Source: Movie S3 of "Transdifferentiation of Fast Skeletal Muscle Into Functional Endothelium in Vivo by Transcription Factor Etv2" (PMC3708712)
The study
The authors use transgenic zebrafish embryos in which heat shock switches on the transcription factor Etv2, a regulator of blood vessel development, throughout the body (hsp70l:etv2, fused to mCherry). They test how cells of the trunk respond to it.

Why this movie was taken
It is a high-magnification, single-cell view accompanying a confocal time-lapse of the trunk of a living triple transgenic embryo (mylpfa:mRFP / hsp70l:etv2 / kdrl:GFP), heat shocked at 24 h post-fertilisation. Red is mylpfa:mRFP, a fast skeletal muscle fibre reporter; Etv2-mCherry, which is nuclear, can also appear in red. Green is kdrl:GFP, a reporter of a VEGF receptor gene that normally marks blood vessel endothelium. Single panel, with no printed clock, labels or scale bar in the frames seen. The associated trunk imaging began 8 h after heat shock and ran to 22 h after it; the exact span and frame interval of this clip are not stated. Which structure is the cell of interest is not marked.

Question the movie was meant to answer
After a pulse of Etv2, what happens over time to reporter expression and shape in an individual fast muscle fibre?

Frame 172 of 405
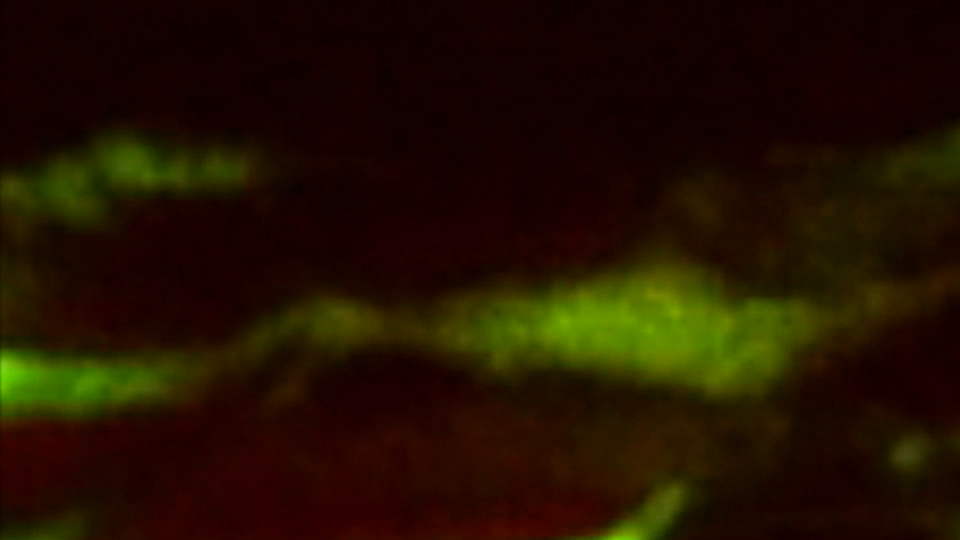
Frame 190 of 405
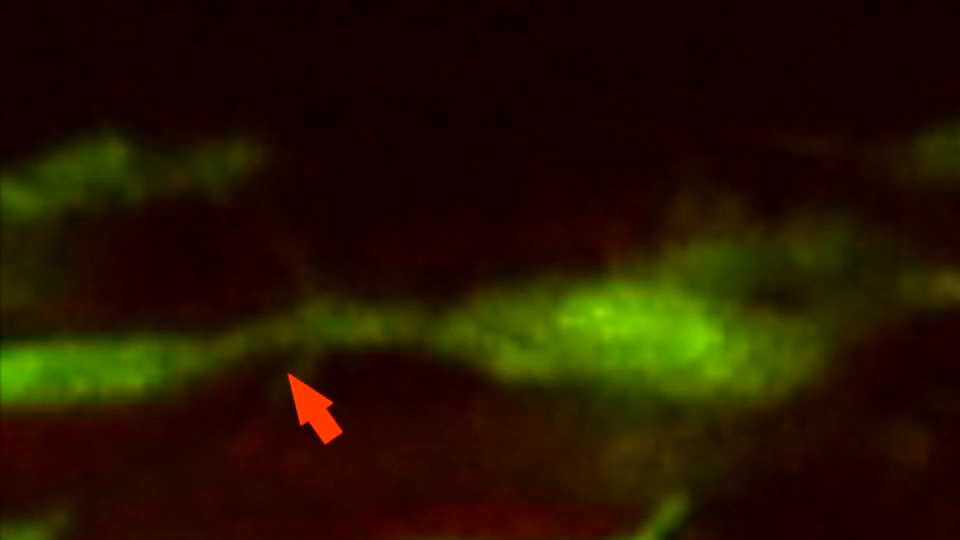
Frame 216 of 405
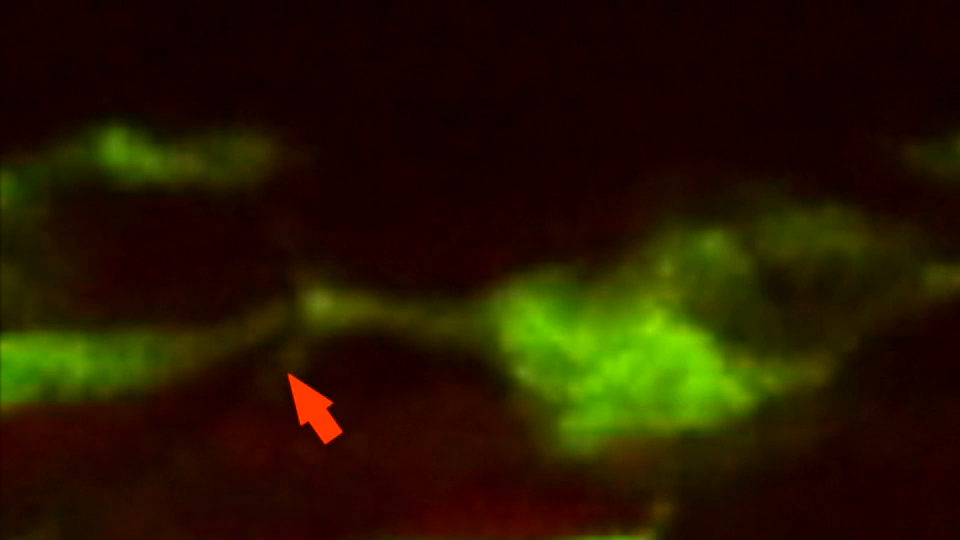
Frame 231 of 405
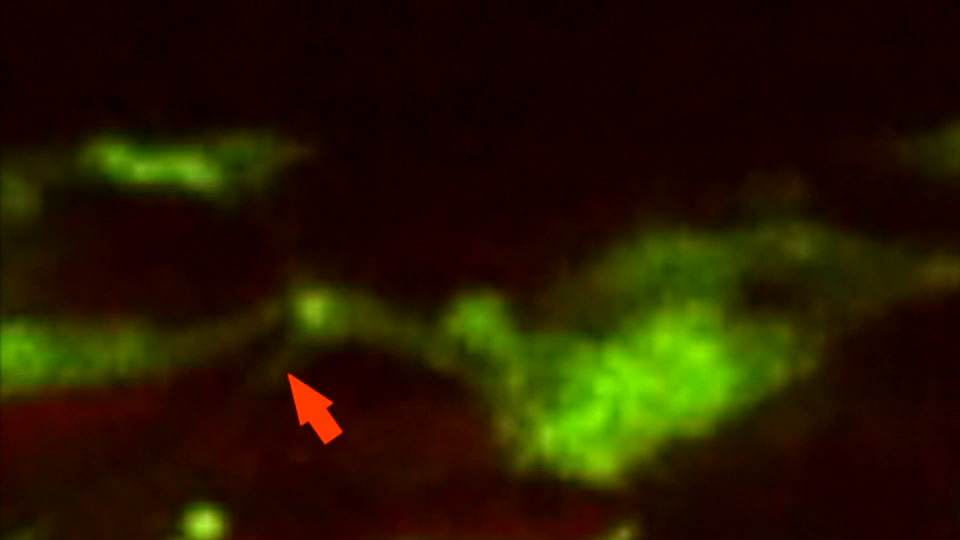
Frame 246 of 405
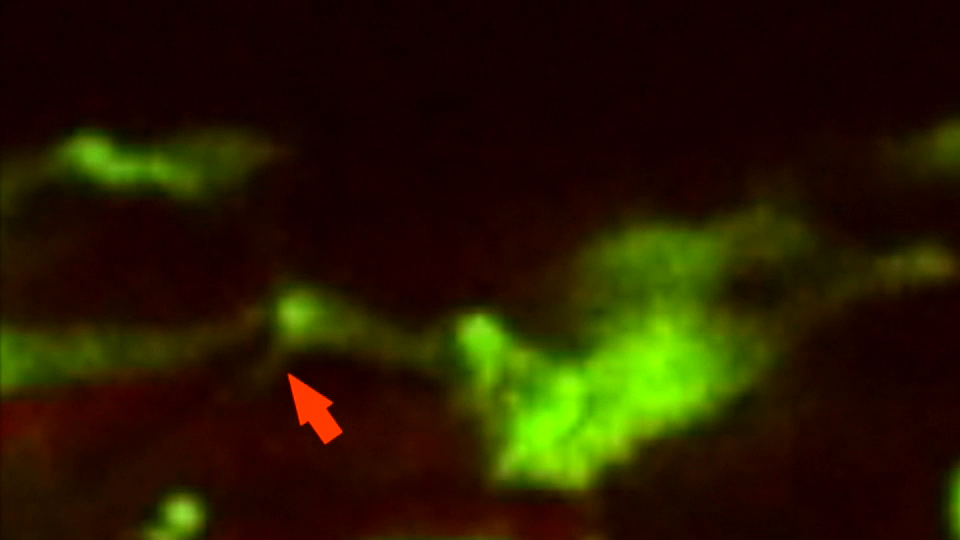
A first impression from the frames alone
The lower neighbour loses kdrl:GFP brightness before its link is lost, while the contact to the still-bright upper neighbour strengthens. Seen: the lower neighbour is strongly kdrl:GFP-positive at 162-197, dimmer by 231-246, and only a dull arc in later frames, while the marked cell keeps brightening. Its join to the knob fades by about 347. The upper neighbour stays bright, and its strand gains signal from about 276. The notes describe the exchange of links but not the partner's earlier dimming. Known: GFP is long-lived, so a fast loss is unlikely to be simple promoter shut-off. Inference: the lower cell may be flattening, leaving focus, dying or failing to sustain conversion, and contact may be kept preferentially with the partner in the stronger vascular state.

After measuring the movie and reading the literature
Neighbour dims, but its link never fully breaks
In one movie of a muscle cell turning into a vessel-like cell, a neighbour loses about half its visible glow while becoming a thin rim, its link fades but stays faintly detectable to the end, and a link to another neighbour grows; the cause could not be tested.

What cannot be tested comes first. The deposited movie has one plane or projection per time, no junction marker, no death reporter and no fast-turnover GFP. Why the neighbour dims, and whether contact depends on its state, are therefore open. Everything below is one marked cell, two neighbours and one movie.

After a pulse of Etv2, fast muscle fibres switch on kdrl:GFP, change shape and join each other. The first reader proposed that the marked cell loses a fading lower partner and keeps a bright upper one.

The brightness changes are real. Followed relative to the drifting knob, the lower neighbour falls from 1304 to 719 between frames 201 and 247 and to 346 by 405, while the upper neighbour and the marked cell brighten over 201-247. Bleaching or display alone cannot do that. The upper strand is almost absent until 262, then rises to about 32 by 366.

The lost link is not confirmed. Its weakest point declines from 48 at 193 to 17 at 347 and 7 at 405, above both local backgrounds in all five late frames, though narrowly at 347. The neighbour dims more steeply than the link over the same interval, so a strict order is weak.

My first reading was that GFP simply moved within the view. The registered test mostly went against it. Lower-plus-middle GFP falls from 1481 to 864 and 571 without recovery, and out to the frame edge it halves and then plateaus near 1000-1200. The middle zone's gain covers a minority of the loss. What is seen is that the strip becomes a thin arc round a GFP-free body with muscle-level red. Thinning with partial departure from plane or frame remains the best account, at about 55%. True loss of GFP in a failing cell is the main rival at about 25%, although no beads or fragments appear, unlike Figure S9A.

Partner preference is not supported: one event, a persisting link, and an upper neighbour that was the dimmer one when its strand first appeared. Neither of the two other movies opened repeats it; S2 has one loose analogue, by fragmentation.

Figure 3C already draws two left processes and then only the upper, and shows the dim ring. The text describes vacuoles, thinning and new contacts. Contact turnover is known in native zebrafish vessels. What is new is only the time courses for one cell, and interest is low.

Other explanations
1. Real loss of GFP by a failing or dying cell, ~25%, raised because the registered total does not recover. For: the paper says some GFP+ fibres appear to undergo apoptosis; an S2 limb fragments. Against: no beads or fragments in the lower neighbour, unlike Figure S9A.

2. Promoter shut-off or reversion, ~8%. Against: fast for stable GFP. Etv2 transcript is already low by 16 h after heat shock (Figure S2), while the marked and upper cells keep GFP.

3. Preferential contact with the more vascular partner, ~5%. For: dimming precedes the upper strand's gain, 1 of 1. Against: one event; the lower link persists; when the upper strand was first visible the upper neighbour was dimmer (118 against 182 peak at 201); GFP brightness does not measure vascular state.

4. Bleaching or display drift alone: excluded here by opposite trends in the same frames.

5. Other or unknown, ~7%.

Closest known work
Nearest: PMC3708712 (opened, source). Same cell; reports thinning, vacuoles and new contacts. Left as new: only the measured time courses of one neighbour and two links.

PMC4401649 (opened): zebrafish vessel pruning; contacts shrink until a last bridging cell detaches. Same: gradual thinning of one contact. Differs: native endothelium with junction and membrane markers; here detachment was not seen.

PMC8380458 (opened): filopodial contacts, junctional rings and luminal pockets in anastomosis; junction detachment in rasip1 mutants. Same: contact turnover. Differs: native vessels, junction reporters.

PMC6119192 (opened; the words searched hit only its reference list; otherwise abstract only): junction-based lamellipodia in endothelial rearrangement.

Five searches gave no paper on partner choice between converting muscle cells.

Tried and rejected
- Fixed boxes: misleading because the knob drifts (x 370 to 293 to 374; y 331 to 230). The apparent recovery of left-hand GFP in a check is withdrawn after registration.
- The 405 link value in a check used a wrong target; redone as 7.0.
- Template matching of S3 into S2: scattered best scores (~0.68-0.79), no match.
- Bleaching check: axial-vessel boxes fall in S2 (135 to 92) and S1 (54 to 40), so some bleaching or drift is possible, but it cannot explain opposite trends within S3.
- Second hole, in the marked cell: green ~12, red ~39-48; bleed-through not excluded.
- 'Link lost by about 347': mostly display brightness.

